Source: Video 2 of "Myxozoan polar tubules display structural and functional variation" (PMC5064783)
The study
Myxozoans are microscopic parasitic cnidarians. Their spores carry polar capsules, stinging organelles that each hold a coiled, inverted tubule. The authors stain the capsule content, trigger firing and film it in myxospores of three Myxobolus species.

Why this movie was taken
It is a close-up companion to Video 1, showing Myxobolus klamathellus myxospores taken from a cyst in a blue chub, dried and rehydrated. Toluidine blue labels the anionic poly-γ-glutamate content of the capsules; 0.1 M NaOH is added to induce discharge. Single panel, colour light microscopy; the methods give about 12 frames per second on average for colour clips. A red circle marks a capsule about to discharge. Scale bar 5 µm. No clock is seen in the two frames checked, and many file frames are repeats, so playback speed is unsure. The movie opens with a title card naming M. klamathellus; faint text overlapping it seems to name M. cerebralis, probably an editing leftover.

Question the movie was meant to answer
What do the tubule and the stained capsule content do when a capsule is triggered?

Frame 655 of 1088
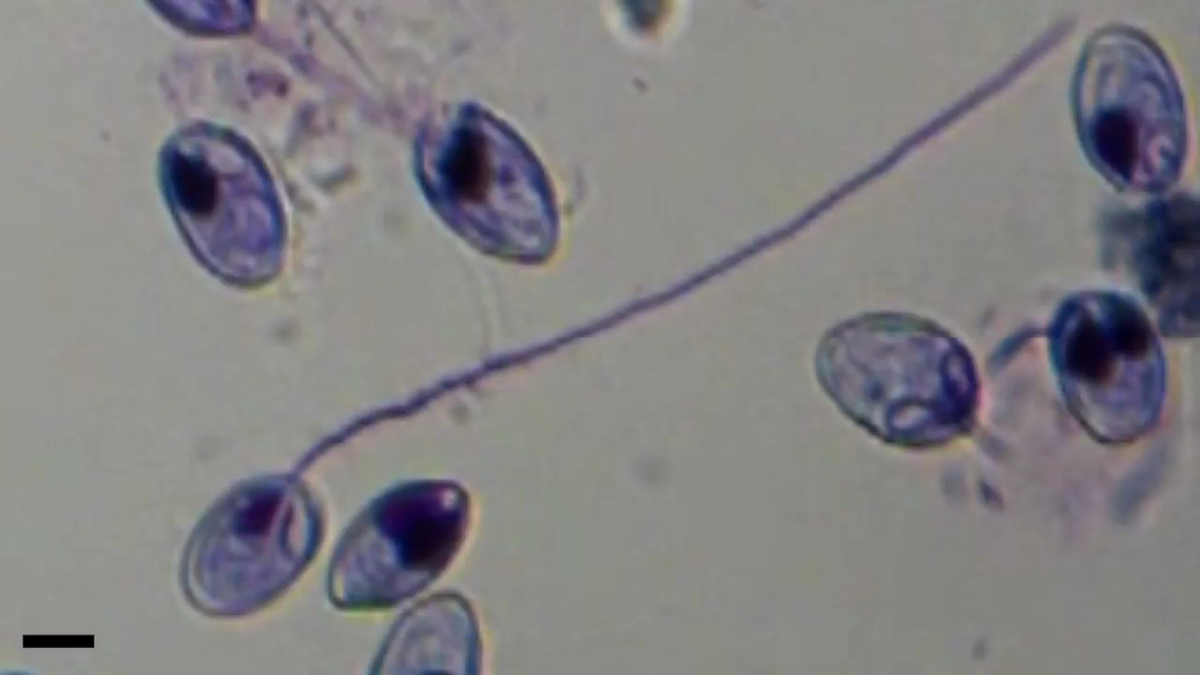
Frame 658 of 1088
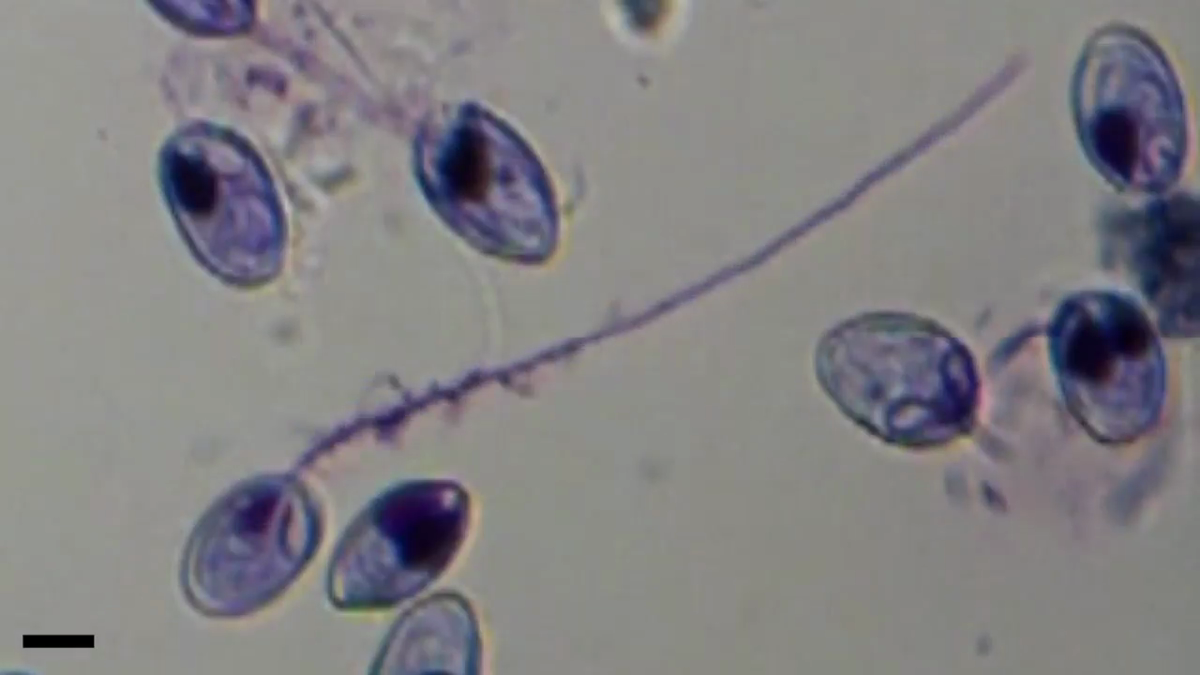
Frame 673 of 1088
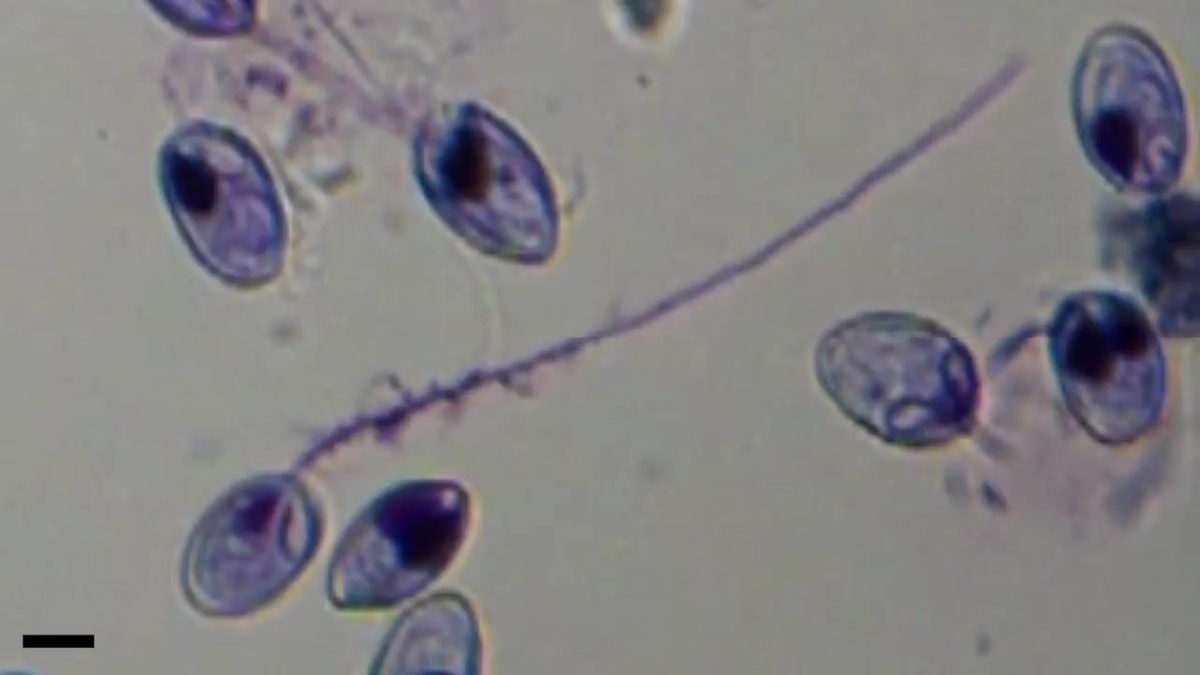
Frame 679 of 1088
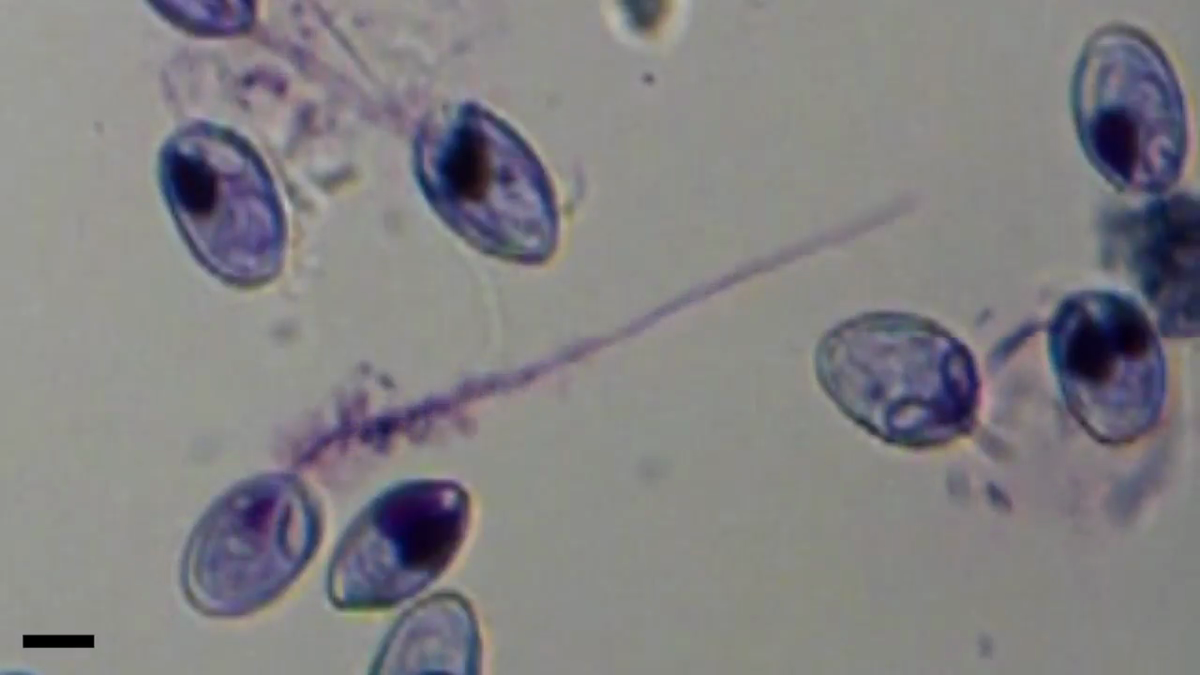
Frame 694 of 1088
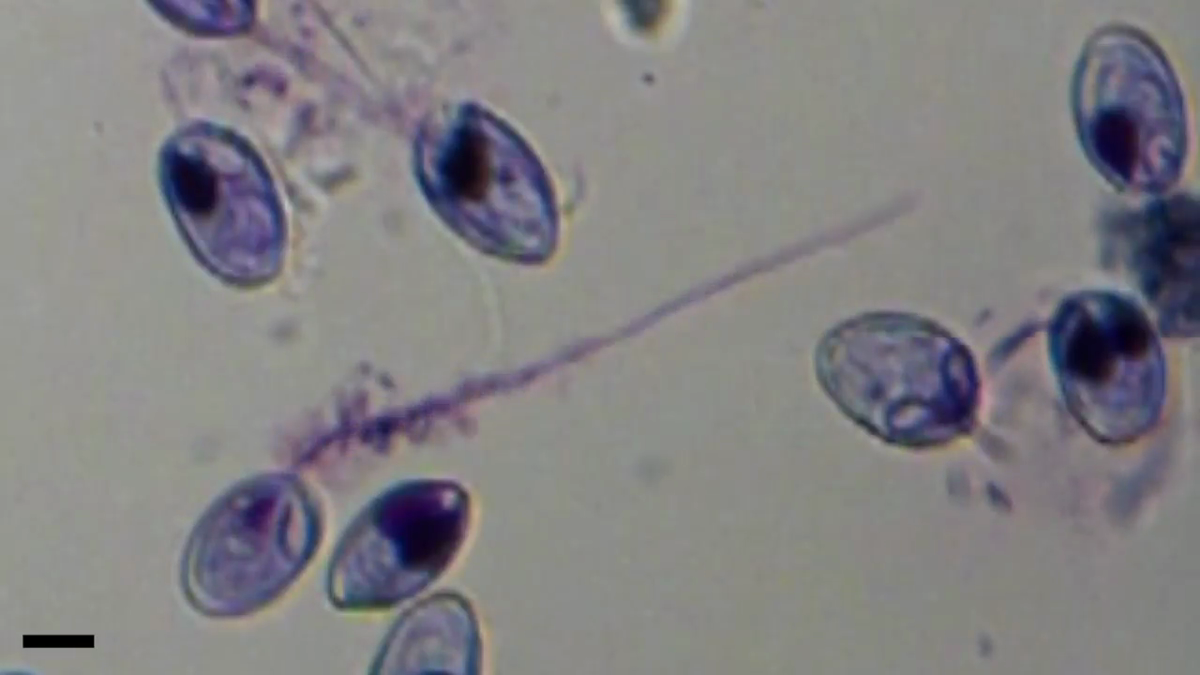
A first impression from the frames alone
Capsule polymer leaves at several discrete sites along the proximal shaft, not visibly at the tip. Seen: a small granule stands on the shaft at 645–655. At 658 several separate tufts and a looped strand stand on both sides of the proximal shaft while the capsule still holds stain. No cloud forms at the tip. The tufts then merge into a cloud. Inference: stained poly-γ-glutamate exits through pores or weak spots in the wall, swelling into sticky strands. The companion Video 1 caption also places injection in the proximal half. Discrete sites restricted to one half suggest a regional wall structure. Alkali damage, or leakage around the base spreading along the shaft, remain possible.

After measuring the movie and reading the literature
Stinging tube leaks sideways near its base
When this fish parasite fires its stinging capsule, the stained contents come out of the side of the lower part of the tube, in this clip at several separate spots and not visibly at the tip, as the authors themselves reported and explained by small side openings.

Three tests that the cause would need are missing: no milder trigger was filmed, openings were not imaged during release, and repeat of sites between capsules could not be measured. What follows confirms where dye leaves, not why.

Myxozoan spores carry capsules that fire a hollow tubule. Here its stained contents leave from separate places on the lower shaft. Camera images are held for about 20 file frames in slow motion, so this rests on three or four exposures. The flanks are clean until the tubule is fully out. At frame 647 dye stands mainly 8-16 um from the base, with a little at 0-4 um and clean shaft between. At 665 there are ten peaks from 1.6 to 24.6 um on a 58-um tubule and almost nothing beyond 28 um. The capsule still holds stain, and dye in the distal shaft fades without a halo. The tip is secure inside the picture only from about 657.

Video 1 contains nine circled discharges of this species, including those enlarged in this clip and in Video 3. All nine release dye near the spore end; separate tufts are clear in four and unresolved in five. In three, dye first appears beside the spore, and an uncircled spore has a plug at its apex. These count against a rule that release begins away from the base. One M. shantungensis discharge releases distally, and one M. cerebralis discharge shows no flanking dye.

Lateral openings in the proximal wall remain the best explanation. SEM shows openings along a double helix, though the helix thins gradually and runs well past mid-tubule. That each tuft sits on openings is inference, since the openings are too small for light microscopy. Leakage from the base may add to the cloud. Alkali damage is argued against only by other species, including C. shasta, which kept its dye with the same trigger.

The source paper is the nearest known work and makes the same claim: dye escaped through lateral openings in the proximal half, with this video cited, and the tip is sealed. Fig. 1a draws it. Only the coarse spacing and strand form of the tufts go unmeasured there, and one discharge cannot show whether pores open patchily or gel clumps. The observation is sound and already explained in print.

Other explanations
1) Leakage at the base spreading along the shaft, about 8% as the main route here. For: dye first seen beside the spore in 3 of 9 circled discharges; apex plug in one uncircled spore; 0.21 at 0-4 um at 647 and the final cloud is thickest in the first 8 um. Against: at 647 the strongest release is at 8-16 um with 4-8 um clean; separated tufts in the Video 3 event.
2) Alkali damage to a weak wall, about 6%. For: every discharge used NaOH, no other trigger filmed. Against, but only across species: one M. cerebralis discharge shows no flanking dye in nine frames (0.0000-0.0009); C. shasta capsules fired with 0.1 M NaOH kept dye. A wall in M. klamathellus that is especially alkali-sensitive is not excluded.
3) Debris, focus or compression artefact, about 1%. Against: flanks clean at 581-625, tufts persist through held frames and then disperse.

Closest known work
Nearest: PMC5064783 (the source; opened and read in full): same movie, same proximal lateral release, same explanation by openings; only tuft positions and strand form are not given.
PMC5566210 (opened, passages): C. shasta, same trigger, dye retained and no openings; differs in species and outcome.
PMC8684318 (opened, passages): restates lateral-pore release in some Myxobolus and sealed tips; no new test.
Left as new: only a description of coarse tuft spacing in one discharge.

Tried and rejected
Fixed sites: scaling 647 positions by 58.4/63.9 predicts 10.6 and 13.6 um for the 11.6 and 14.9 um features and matches two 665 peaks; others do not match cleanly, so not claimed. Even 5-um spacing on one side rests on four points; not claimed. Treating Videos 1-3 as independent was dropped once the shared events were found. Video 3 distances from the spore are unreliable because the trace starts in or beside the spore; only separations are used. The flank index in a check leaves out tufts merged with the tubule mask, so understates this clip (0.0010 at 647, 0.0080 at 731). Crops in checks do not always hold the tip, so they are not used as a count of 'no tip cloud'. Literature searches: checks.

